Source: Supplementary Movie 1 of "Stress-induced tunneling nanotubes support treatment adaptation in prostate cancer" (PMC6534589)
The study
The authors examine tunneling nanotubes (TNTs), thin actin-based membranous channels that bridge distant cells, in cultured human prostate cancer cells. They test how androgen receptor blockade and metabolic stress relate to them. The paper counts a structure as a TNT only if it is about 1 µm wide or less, has a narrow base and does not adhere to the culture dish.

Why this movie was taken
Two models had been proposed for how TNTs arise: an actin-driven protrusion growing from one cell towards another, or a connection left when cells that were in contact move apart. LNCaP cells were grown in a glass-bottom dish in medium with charcoal-stripped serum (CSS, androgen deprivation) and filmed live at 37 °C and 5% CO2 with a 40x oil lens on a spinning disc microscope. The single panel is a greyscale transmitted-light view with no visible fluorescent marker. The printed clock runs from 0 to about 2 h 10 min over 27 frames, about 5 min apart if evenly spaced. Scale bar 20 µm (printed as 20,000 nm).

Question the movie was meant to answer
Do thin connections between cells appear during filming, and if so, how do they arise?

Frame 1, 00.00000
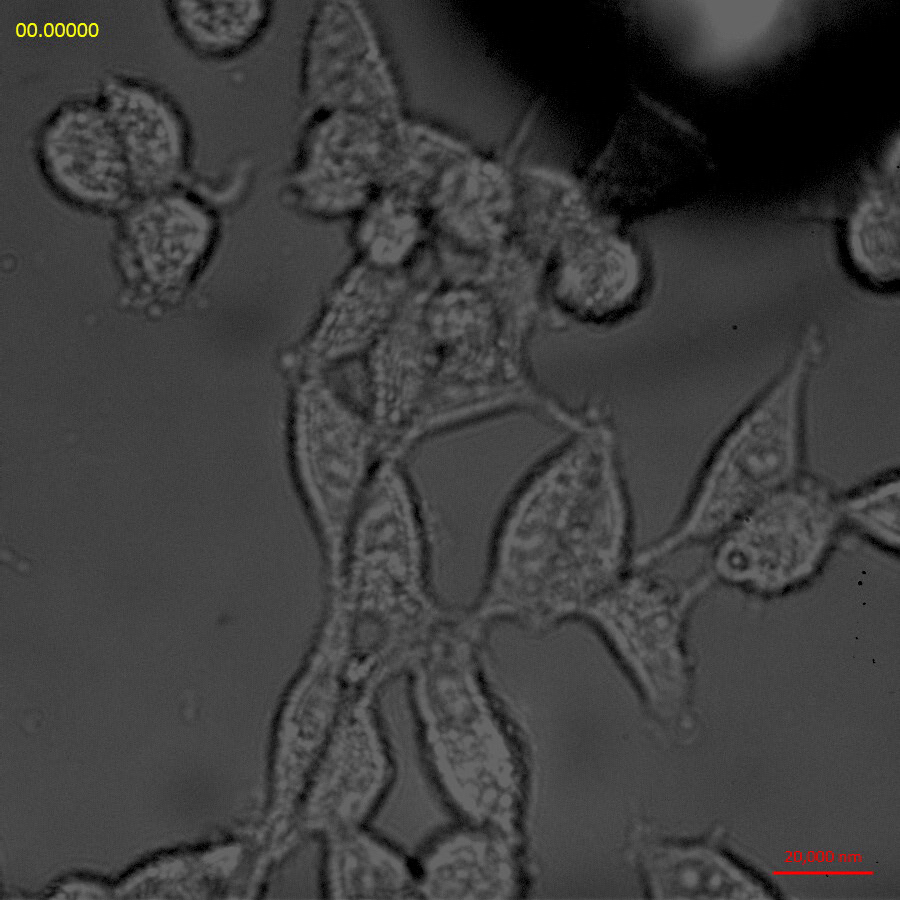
These are LNCaP prostate cancer cells, an androgen-responsive line known for weak attachment to culture surfaces (PMC4223027); here they sit in strings and clumps. Actin and microtubules shape their spindle bodies and processes, while adhesions hold them to the glass and to each other. In other work, actin-based tunneling nanotubes carry vesicles and organelles between distant cells. Here charcoal-stripped serum withdraws androgen, and filming asks whether such bridges grow out from one cell or are drawn out as touching cells part; other cell types have shown each route (PMC13237313).

At the start the cells are already a connected network. Spindle-shaped cells meet at their tapered tips, and stout processes span the gap between the central cluster and the cell below it. At roughly 2–3 µm these processes are too wide for the paper's definition, and are probably ordinary cell extensions. Rounder cells sit at the cluster's edge and in a separate trio, so they are probably less spread on the glass; one of the trio carries a thin, curved process that ends free. To the right, a spindle cell holds a tapering tip with a small knob in open space.

The thinnest link candidate is already present: a faint fibre, about 1 µm wide, reaches the rim of the round cell on the far right from the direction of the cluster. Its other end is lost beneath a dark out-of-focus object, so I can't tell whether it joins another cell. Unlabelled transmitted light cannot show actin content or an open channel.

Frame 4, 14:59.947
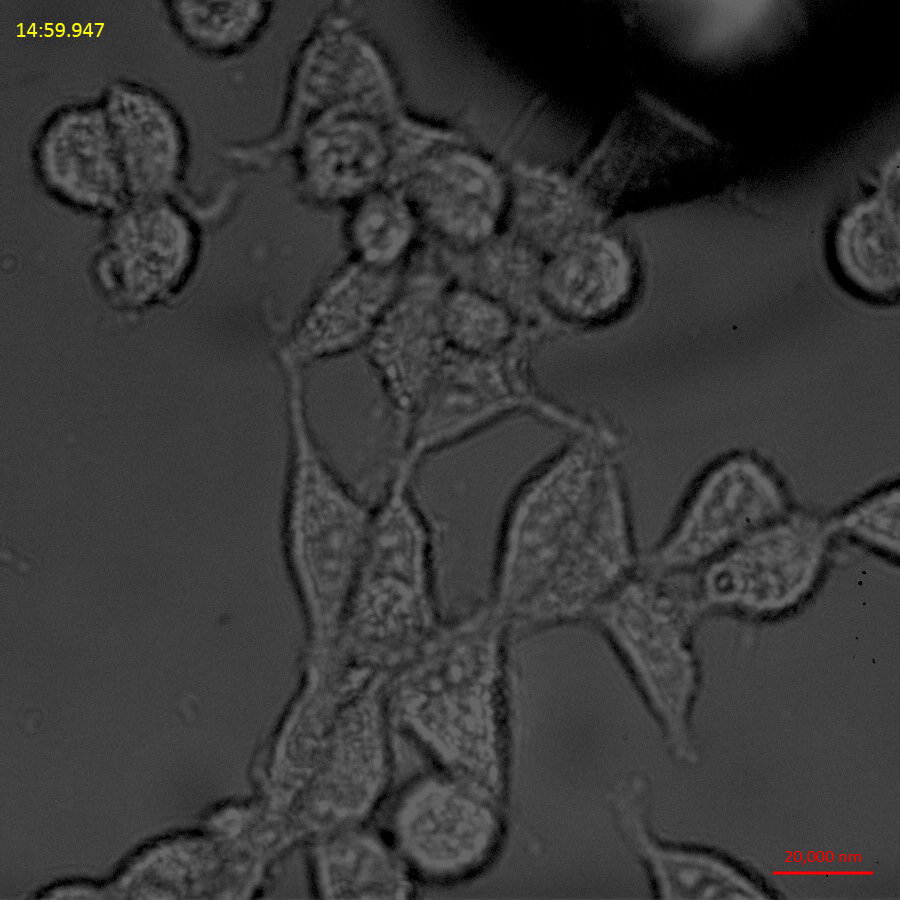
The network is being remodelled by retraction and pulling, and as yet no new bridge joins separate cells. The right-hand spindle cell withdraws its knobbed tip about 20–22 µm, nearly all within 10 minutes, and its free end becomes a smooth dome; adhesion release with actomyosin contraction probably drives this.

The thin fibre at the far-right round cell also lets go. Its end leaves that cell's rim by about 10 minutes, then recoils about 10 µm toward the cluster in the next 5, as a strand under tension would after losing its anchor.

Elsewhere contacts are drawn out without breaking. At the cluster's left edge, a spindle cell's body draws away from its neighbour, stretching its upper end into a neck roughly 17 µm long. In the middle, the lower cell and the cluster cell above it are drawn into a second neck, about 12 µm long. Both resemble the separation model, but at about 2 µm wide with broad bases they aren't nanotubes by the paper's definition.

Protrusion-like growth occurs too: in the last 5 minutes, the upper cluster sends a process about 12–14 µm toward the trio's curved one. Both ends look free.

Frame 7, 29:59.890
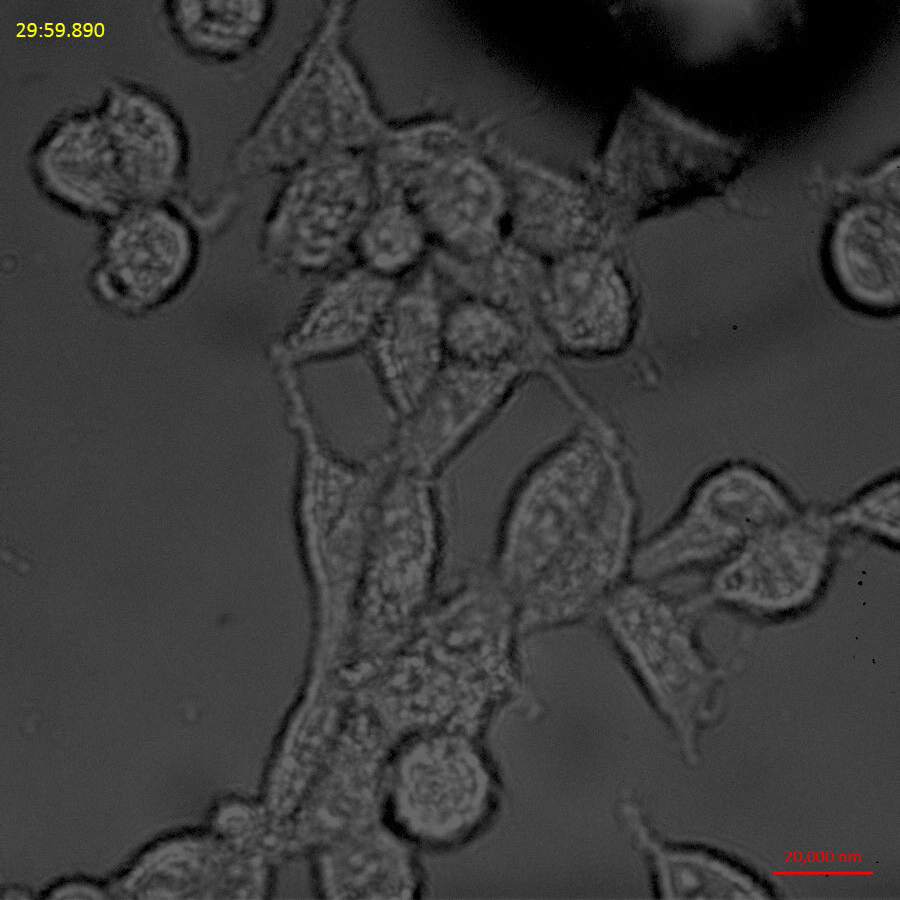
The cells are still changing shape and pulling on their contacts, but no thin thread clearly bridges separate cells yet. The cluster's right-hand round cell flattens part of its rim but stays rounded; from about 25 minutes it puts out a thin process into open space, roughly 10 µm long by now and ending free. Across the gap, the neighbour of the opposite round cell pushes out a short, ruffled edge in the last 5 minutes. Both look like actin-driven protrusion, but adhesion to the glass can't be judged here.

The upper cluster's process widens into the corner of a triangular cell as that cell spreads and the round cell beneath it shifts away. This is more like an adhesive spreading edge than a nanotube; contact with the trio's curved process remains uncertain.

The left neck bends and becomes knobbly without lengthening or thinning, so separation has stalled there. The middle neck goes further into reverse: the lower cell advances a few micrometres toward the cluster, and by 25 minutes the neck has shortened and broadened into wide contact. A drawn-out link can therefore be reabsorbed, and pulling apart isn't the only trend.

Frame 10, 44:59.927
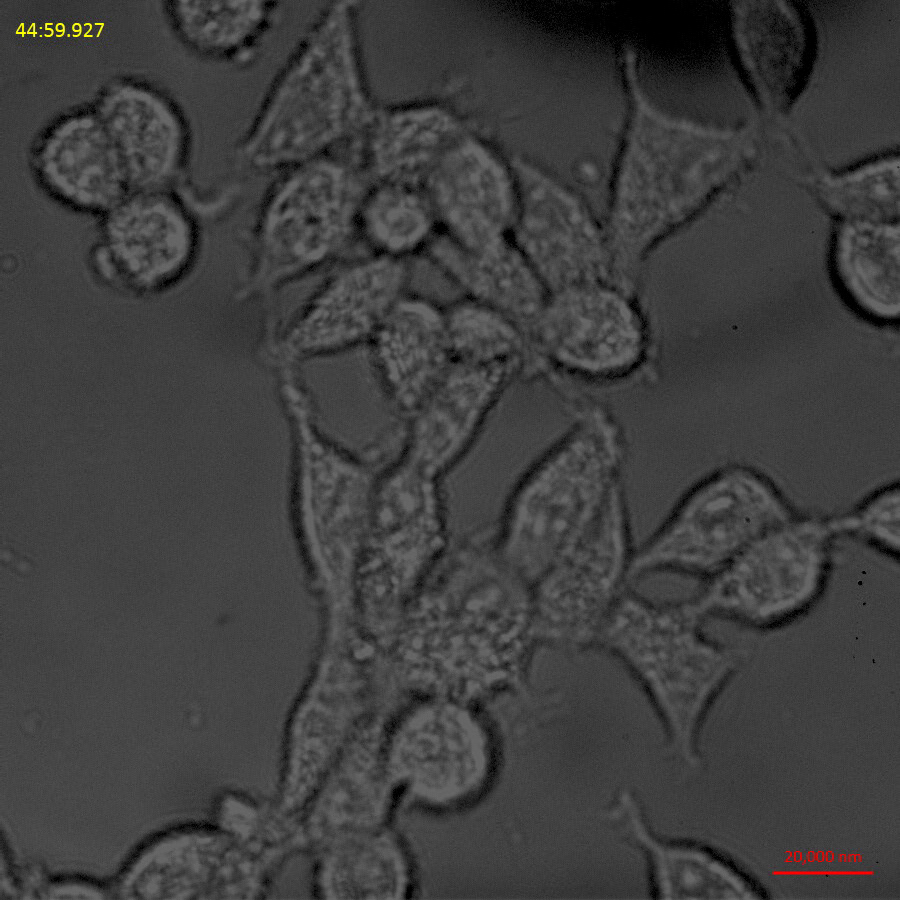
A link now joins cells that looked separate. Beyond the gap, the neighbour of the right-hand round cell still ended in a free, knobbed tip at 40 minutes, with fine processes of a spindle cell about 8–11 µm away. By 45 minutes a pale strand roughly 15 µm long spans the space to where that spindle cell meets a triangular one. Closing at 1–2 µm/min fits actin-driven protrusion, possibly from both sides, rather than cells parting. The receding out-of-focus object uncovered the spindle cell, so earlier contact beneath it can't be excluded. The strand looks like a 2–3 µm band or paired fibres, so it isn't clearly a nanotube.

An older link is failing meanwhile. The bridge from the cluster's lower corner to the large spindle cell, still solid at 40 minutes, fades to faint lines as the spindle cell's tip draws back. A thin strand may also link the cluster's left round cell to the top of the left neck.

Elsewhere, the lower cell keeps advancing and its bridge becomes broad contact. The cluster's right-hand round cell stays rounded; its body shifts toward its own process, and little of that process remains.

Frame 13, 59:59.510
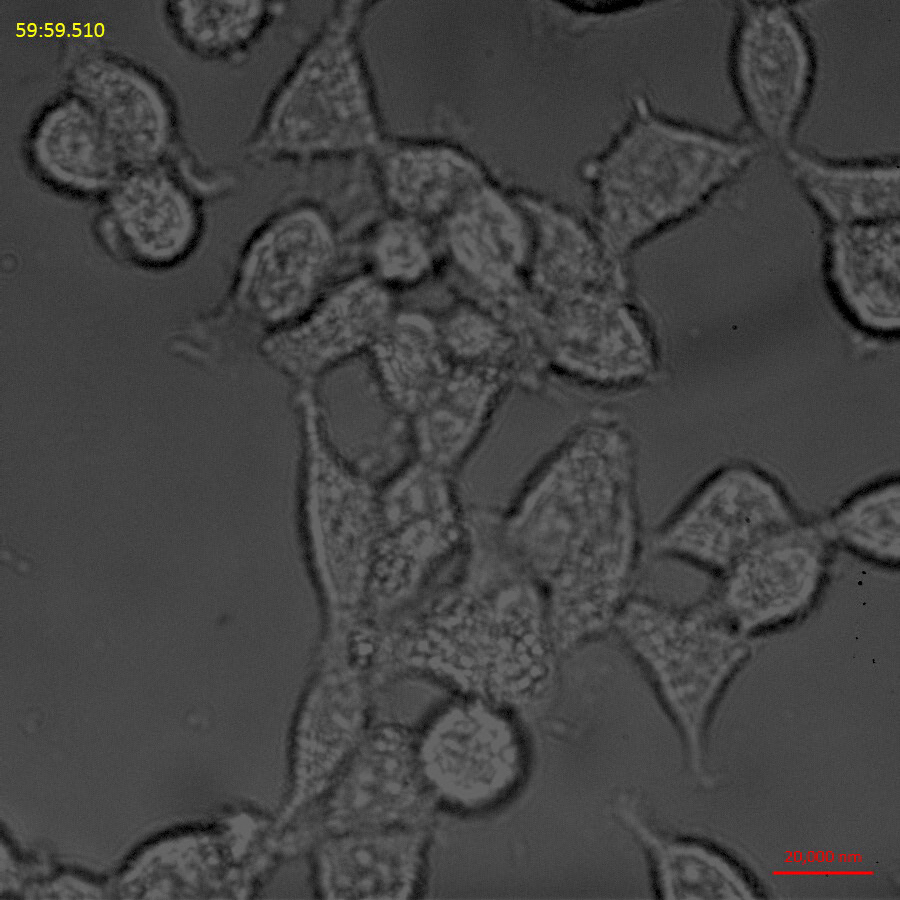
The new link is becoming broad cell-to-cell contact rather than a nanotube. The right-hand cell moves its tapered edge up to the spindle cell's tip, and the roughly 15 µm strand shortens to a few µm at most. This fits a leading process that makes contact and is then filled by cytoplasm, probably through actin-driven protrusion and pulling; adhesion to the glass remains unproven.

Separation also occurs. The cluster's left round cell shifts about 10 µm down from the upper triangular cell, most clearly after 50 minutes, and faint fibres remain in the opening gap. They are thin enough to interest us but resemble retraction fibres, and I cannot trace one continuously between cells. The thin strand I tentatively linked to the left neck no longer joins it; the round cell instead has fine, free-ended processes pointing outward.

Parting does not always leave a thread. The faint remains of the bridge between the cluster's lower corner and the large spindle cell are gone by 50 minutes, leaving a gap with only a short stub on the cluster side. On the large cell's other flank, a right-hand cell withdraws its tip without a clear strand.

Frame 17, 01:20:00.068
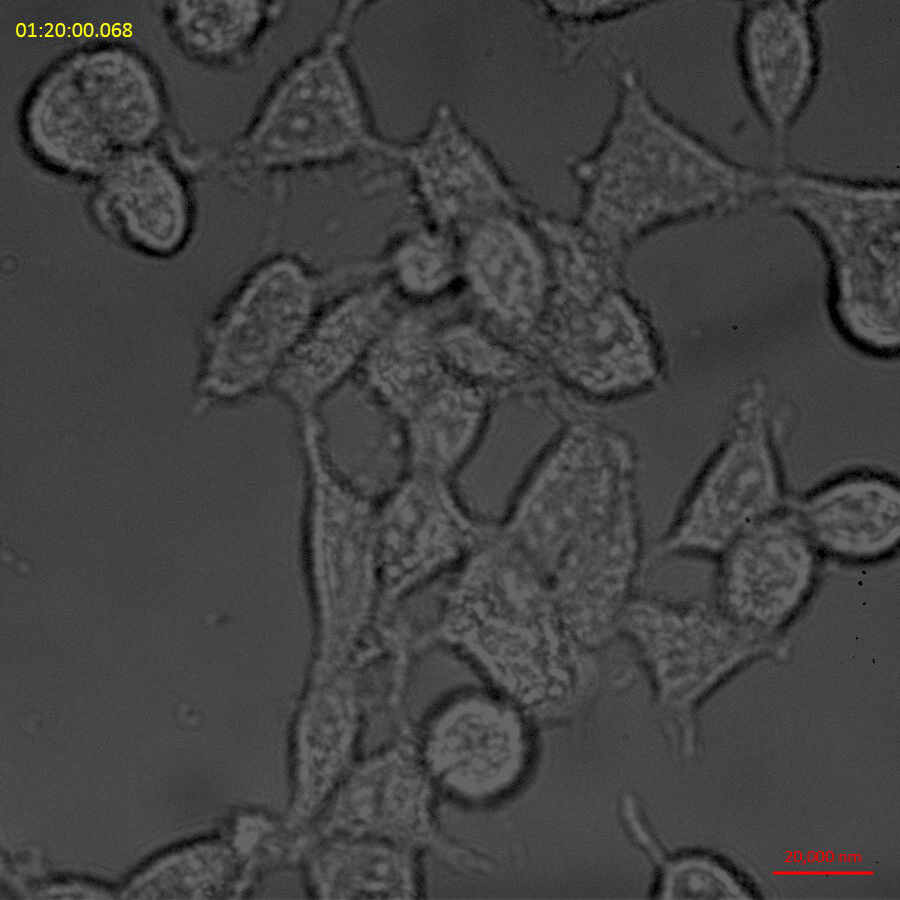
Separation is now the clearest source of thin links, in two places. Below the small knobbed junction, the thin cell margins between the granular cell, the lower cell and the left spindle cell pull back from about 60 minutes. By 75 minutes a beaded strand about 15 µm long and 2 µm wide is left hanging from the junction to the lower cell, with a second short link from the junction to the granular cell. No tip is seen growing across, so retraction around a lasting contact probably made both.

The cluster's left cell moves another 13 µm away, mostly by 75 minutes, elongating into its outward processes. Faint strands still cross the widening gap to the small round cell. From about 75 minutes a fainter strand, 1–2 µm wide, hangs from the upper triangular cell nearly to the departing cell. It is a nanotube candidate, but could be a retraction fibre.

The triangular cell and its cluster neighbour also part, their junction narrowing to a neck about 8 µm long, while its other corner pushes out a lobe that appears to meet the trio's curved process. Protrusion may also rebuild the lost bridge: by 80 minutes a narrow process about 9 µm long again spans from the cluster to the large spindle cell. From about 70 minutes, a domed right-hand cell grows a tapered, free-ended process about 15 µm outward.

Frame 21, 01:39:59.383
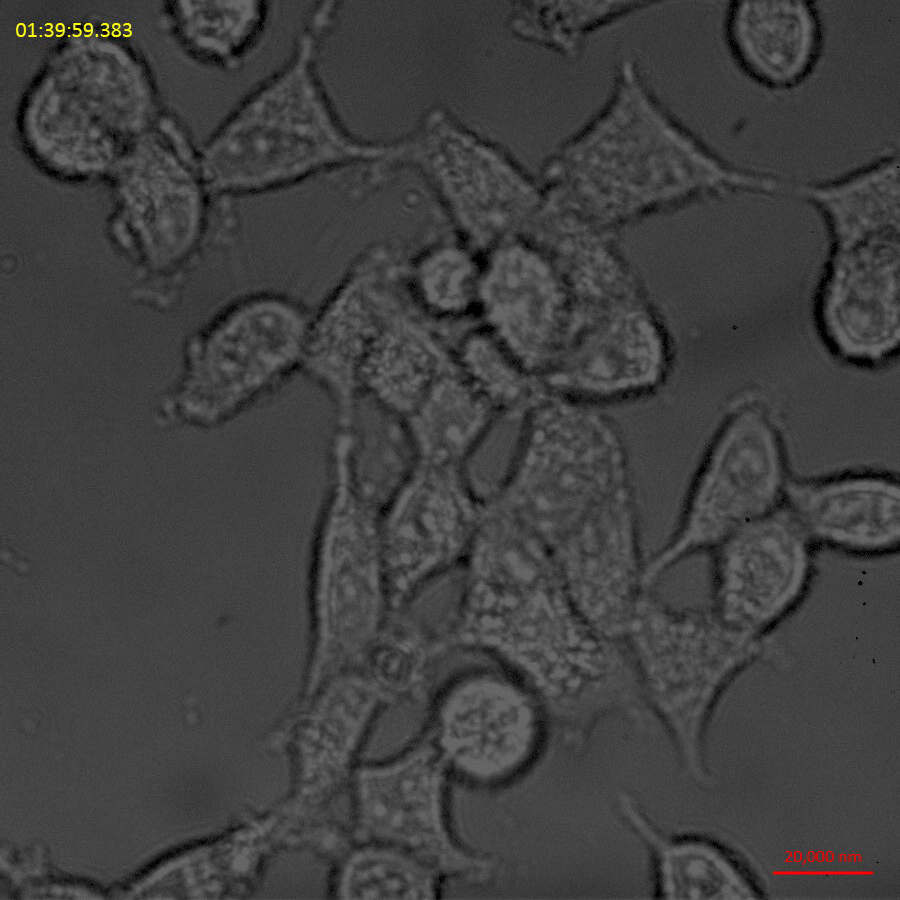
Separation dominates the top of the network, sometimes leaving a link and sometimes not. The strand between the upper triangular cell and the departing left cell is now one of the better candidates: from about 85 minutes it runs straight for about 15 µm, from the triangular cell's lower edge to the other cell's rim, at an apparent 1–2 µm. It shifts sideways without bending, so it is probably held mainly at its ends, which favours a suspended strand over a fibre glued along the glass.

The triangular cell moves toward the trio until its corner abuts the lower trio cell, so the thin approach between them becomes broad contact. On its other side, the neck to its cluster neighbour stretches from about 8 to roughly 15 µm; it still tapers from a wide base, unlike a nanotube.

At the upper right, a spindle cell's process thins, lets go between 90 and 95 minutes, and the cell rounds up. The two cells below it stay joined at 95 minutes by a continuous thread about 12 µm long, but by 100 minutes it has broken, leaving thin tips about 6 µm apart. A drawn-out thread can thus last only minutes.

Protrusion also makes contact: a right-hand cell extends a narrow process to the large cell's edge. A spreading cell covers the strands near the small round cell, and the round cell below comes to hide much of the strand under the knobbed junction.

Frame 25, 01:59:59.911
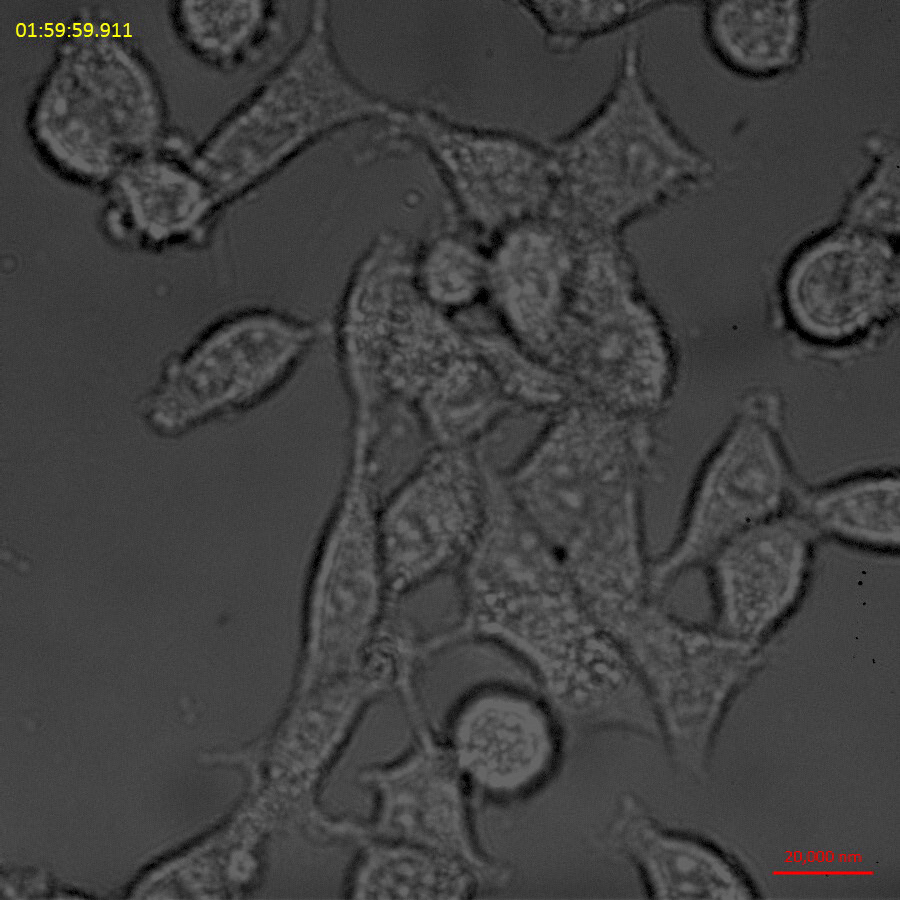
Links made by separation persist here, under changing tension. The lower cell beside the round one draws its left corner away from the left-hand spindle cell and narrows. As the round cell shifts a few micrometres away, the strand from the lower cell's top corner to the knobbed junction comes back into view by about 1 h 50 min, straight and 15–20 µm long. It is the strand first seen near 75 minutes, so it has probably lasted over 40 minutes; at about 2 µm wide, it remains only a candidate.

The strand between the triangular and departing cells also survives. Its upper end moves sideways with the triangular cell's corner, tilting the whole strand while it stays straight, as expected if it is stretched between two cells rather than stuck to the glass. By 2 h its lower end fades short of the departing cell. That cell also pulls back from the spread cell, keeping a short neck of about 5–7 µm.

In contrast, the parted tips at the upper right withdraw within 5–10 minutes, leaving no clear thread, and the right-hand cell rounds up.

Near the trio, the lower cell contracts and blebs, probably through high cortical tension as adhesion weakens, while the triangular cell's stretched neck shortens and thickens, so stretching is reversible.

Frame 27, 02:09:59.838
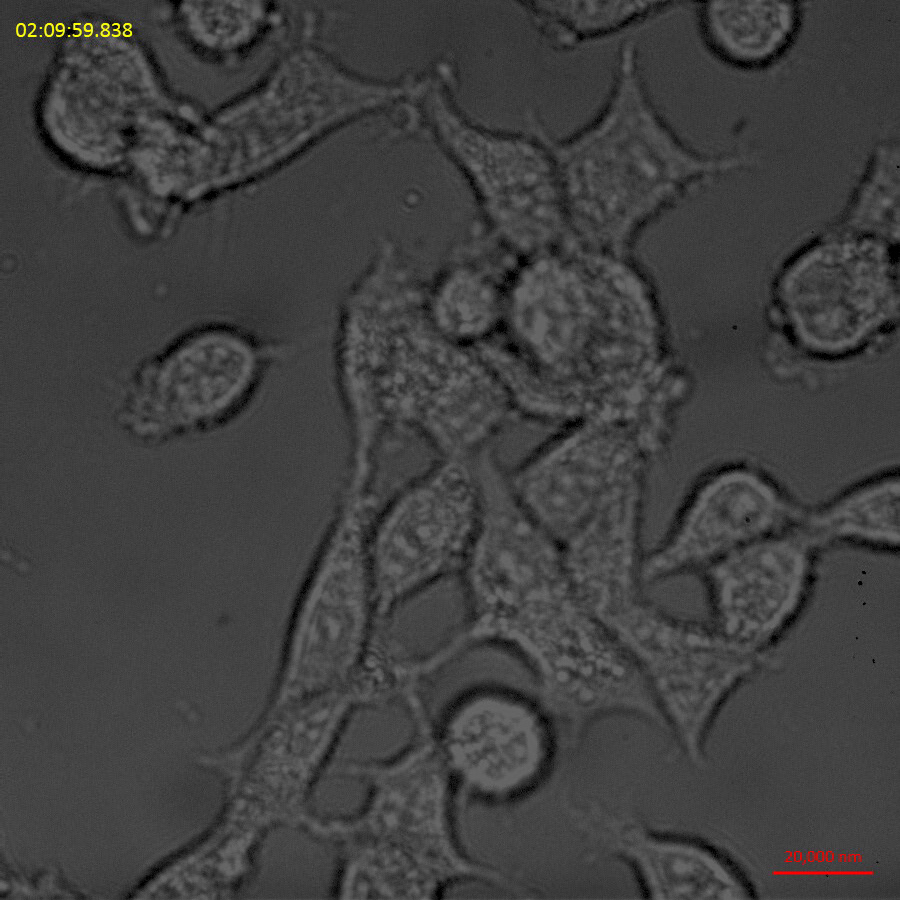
In the last 10 minutes, contacts break, shorten or regrow, and neither route to a bridge is excluded. The cluster's departing left cell loses its short neck to the spread cell by 2 h 05 min. It then rounds and moves away, leaving a short, thin tail that ends free, probably because adhesion gave way to actomyosin tension. The long strand from the triangular cell no longer reaches it; its free lower part still shows faintly, about 12 µm short of the cell by the end.

The strand below the knobbed junction persists but shortens to roughly 10–12 µm, while the junction's link to the granular cell lengthens to nearly 20 µm. Both probably carry tension, but they are still about 2 µm wide. In the final 5 minutes, the lower cell's left corner extends a finer process about 7 µm toward the left spindle cell; that speed fits actin-driven protrusion, and contact is uncertain.

Contraction spreads elsewhere. The cluster's right side becomes ragged at 2 h 05 min and is a rounded mound 5 minutes later, and the right-hand cell withdraws its outward process by about 14 µm. Overall, separation drew out more links than protrusion, but none is a proven nanotube: actin and channel continuity remain untested, and freedom from the glass is only suggested.

